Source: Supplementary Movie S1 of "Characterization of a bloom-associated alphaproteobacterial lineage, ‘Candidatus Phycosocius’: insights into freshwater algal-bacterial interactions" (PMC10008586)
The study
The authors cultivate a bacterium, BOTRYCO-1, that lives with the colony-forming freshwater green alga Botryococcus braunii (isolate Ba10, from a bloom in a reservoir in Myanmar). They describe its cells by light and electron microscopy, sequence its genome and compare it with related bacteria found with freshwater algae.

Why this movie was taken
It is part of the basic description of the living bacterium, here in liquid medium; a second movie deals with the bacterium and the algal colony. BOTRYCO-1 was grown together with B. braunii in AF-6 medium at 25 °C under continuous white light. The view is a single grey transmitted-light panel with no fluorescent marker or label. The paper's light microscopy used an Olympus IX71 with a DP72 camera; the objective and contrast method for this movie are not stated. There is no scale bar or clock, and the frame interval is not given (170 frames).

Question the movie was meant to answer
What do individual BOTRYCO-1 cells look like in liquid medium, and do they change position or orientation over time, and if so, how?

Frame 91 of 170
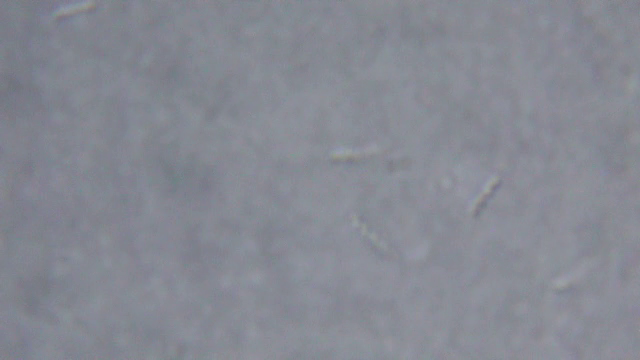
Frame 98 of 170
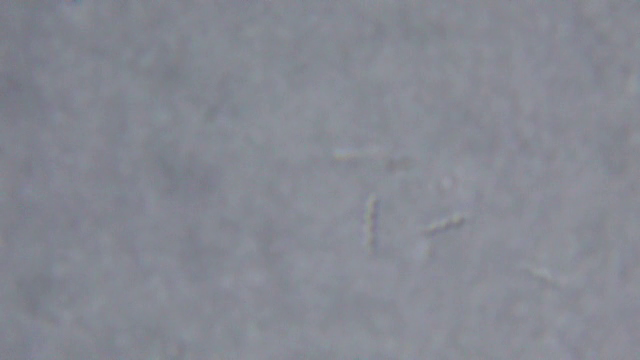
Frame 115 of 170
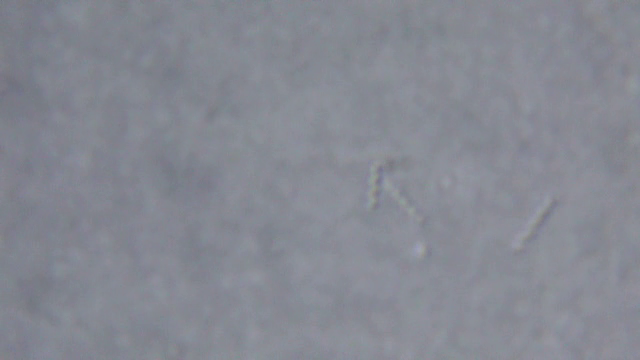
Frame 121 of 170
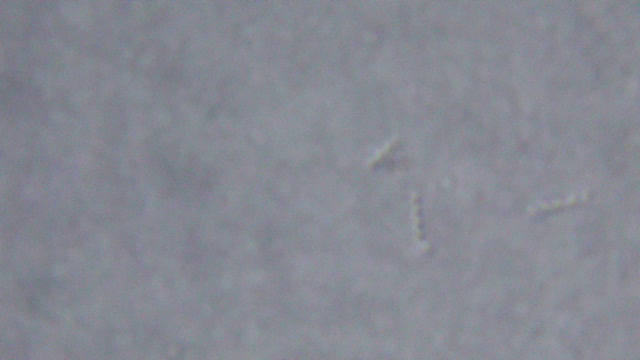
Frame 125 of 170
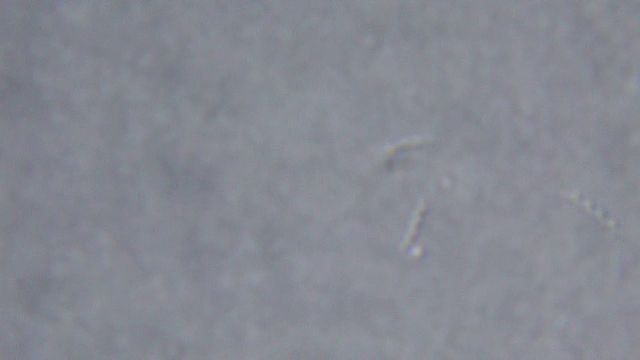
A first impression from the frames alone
Clockwise loops about as small as the cell itself, with one end kept in front. Seen in frames: the right-hand cell circles through up, right, down, left and up again by about frame 160, in a loop roughly 1.5 body lengths across. The lower cell closes two narrower circuits (about 37-98 and 104-156). Established knowledge: flagellated bacteria curve near walls because body and flagellum counter-rotate, but the circles are usually several body lengths wide. Inference: a helical body rolling against a surface, off-axis thrust or a loose surface contact could tighten the circle, giving local search rather than dispersal.

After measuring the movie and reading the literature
Two spiral bacteria circle in body-sized loops
In one field of view, two corkscrew-shaped bacteria that live with a green alga swim round and round clockwise, lengthwise and with the same end in front, in circles only about one body length across, while four others cross faster on far straighter paths.

What cannot be tested comes first: the movie has no scale, clock, focus series, flagellar stain or known mirror orientation, so why the cells circle is open. That two do circle is secure.

Of seven movers followed in Movie S1, two close loops, both clockwise on screen. On the right, a blurred, tilted cell comes into focus at frames 84-103 and circles: its axis turns 655 degrees at 7.55 degrees per frame (R2 0.997) on a circle of radius 40 px. The body is about 68 px long, so the loop is about 1.2 body lengths wide. The lower cell is tighter: 947 degrees in all, on circles of radius 21-23 px, with rests at frames 1-24 and 63-86 that the first reader missed.

Both travel lengthwise with the same end in front. A rod pinned by one end would swing broadside, so simple end-pivoting is excluded; a long flexible tether is not. Turning so consistently one way is not random rotation, and image drift is negligible.

The rest of the field limits the claim. Four cells cross at 7.5-20 px per frame on much straighter paths; three drift slightly clockwise and one bends both ways. Cell B, also helical, arcs clockwise on a wider curve (radius about 82 px), but its axis turns only 0.5-2.9 degrees per frame at 4-6.5 px per frame. I first took the two loopers' similar turning rates as a sign of one mechanism; cell B contradicts that as a general rule. The upper-left cell turns 88 degrees clockwise while hardly travelling.

Wall circling, in which a rotating swimmer is turned by unequal drag near a surface, remains the likeliest explanation. It is documented for H. pylori and modelled for E. coli. The right cell's arrival from out of focus fits; the wall is inferred, and body roll could not be read from the beads. Sticky contact is the strongest rival. 'Local search' is untested.

Movie S2's outer liquid gave no looper; its three candidate tracks were flicker and a cell wobbling in place. The paper says only 'in a spiral manner', and Figs 1, 5, S1 and S2 show cell shape or a straight swimming arrow. What remains new is small: in two cells of this species, loops no wider than about a body length. Circling itself is textbook behaviour.

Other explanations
1. Loose tether or sticky contact (about 25%). FOR: low speed, idling of the lower cell in frames 1-24 and 63-86, small circles, and cell B not circling as tightly. AGAINST: end-pivoting would put heading about 90 deg from axis, but it is within 11-13 deg; the lower cell's circle centre drifts 28 px in x. A long flexible unseen tether is not excluded, least of all for the right cell, whose centre moves only about 10 px.
2. Intrinsic curved swimming, bent body or off-axis thrust (about 12%). FOR: differs from cell to cell, no wall seen. AGAINST: in bulk this usually gives a helix, not a flat circle (established knowledge), and focus stays steady.
3. Rotational diffusion (<1%): excluded by one-way turning of 655 and 947 deg.
4. Flow, drift or identity swap (about 2%): drift nil; the right cell is isolated; the crossing at frames 106-116 was followed by eye.

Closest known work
NEAREST: PMC7834020 (passages opened): Helicobacter pylori makes clockwise circles near glass as a pusher, counterclockwise as a puller; its cheY mutant only clockwise. Same: one-way circles at a surface by a swimmer with flagella at one pole. Differs: another phylum, known flagella and geometry; I did not retrieve its radii.
PMC4438609 (opened): E. coli model, circles from counter-rotation, curvature set by wall slip; example radius 40 um, one third of that on other stripes, i.e. many body lengths.
PMC6356978 (opened): model; wall rolling gives circles, tighter when closer.
PMC13078776 (abstract only): clockwise surface circling of E. coli.
PMC8837006 (opened by word search, no match): Leptospira motility review.
PMC8432965, PMC6244147 (openings only): Spiroplasma, helical, kink-driven.
PMC10008586: source paper, opened.
LEFT AS NEW: the species and the size of the loop relative to the body (radius about 0.35-0.6 body length) in two cells. The literature search was limited to ten queries of titles and abstracts.

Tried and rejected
Constant turning rate regardless of speed: fitted 2 cells, failed on the third (cell B, 0.5-2.9 deg/frame); withdrawn. Automatic tracking of the lower cell jumped to the central pair and a bright bead; replaced by anchored segments, with rough frames left near 47-51, 61-63 and 136-138. Cell B after frame 124 locked on the central pair; discarded. Transit3's axis rotation of -135 deg in a check is opposite to its clockwise path and unreliable; only its path is used. Net heading of transit1 differs between smoothing windows, so no net sense is given. Body-roll kymograph inconclusive. Shorter outline of transit cells (40-47 versus about 79 px) may be tilt or blur. A -388 deg 'rotation' in Movie S2 was flicker in a crowd of cells.

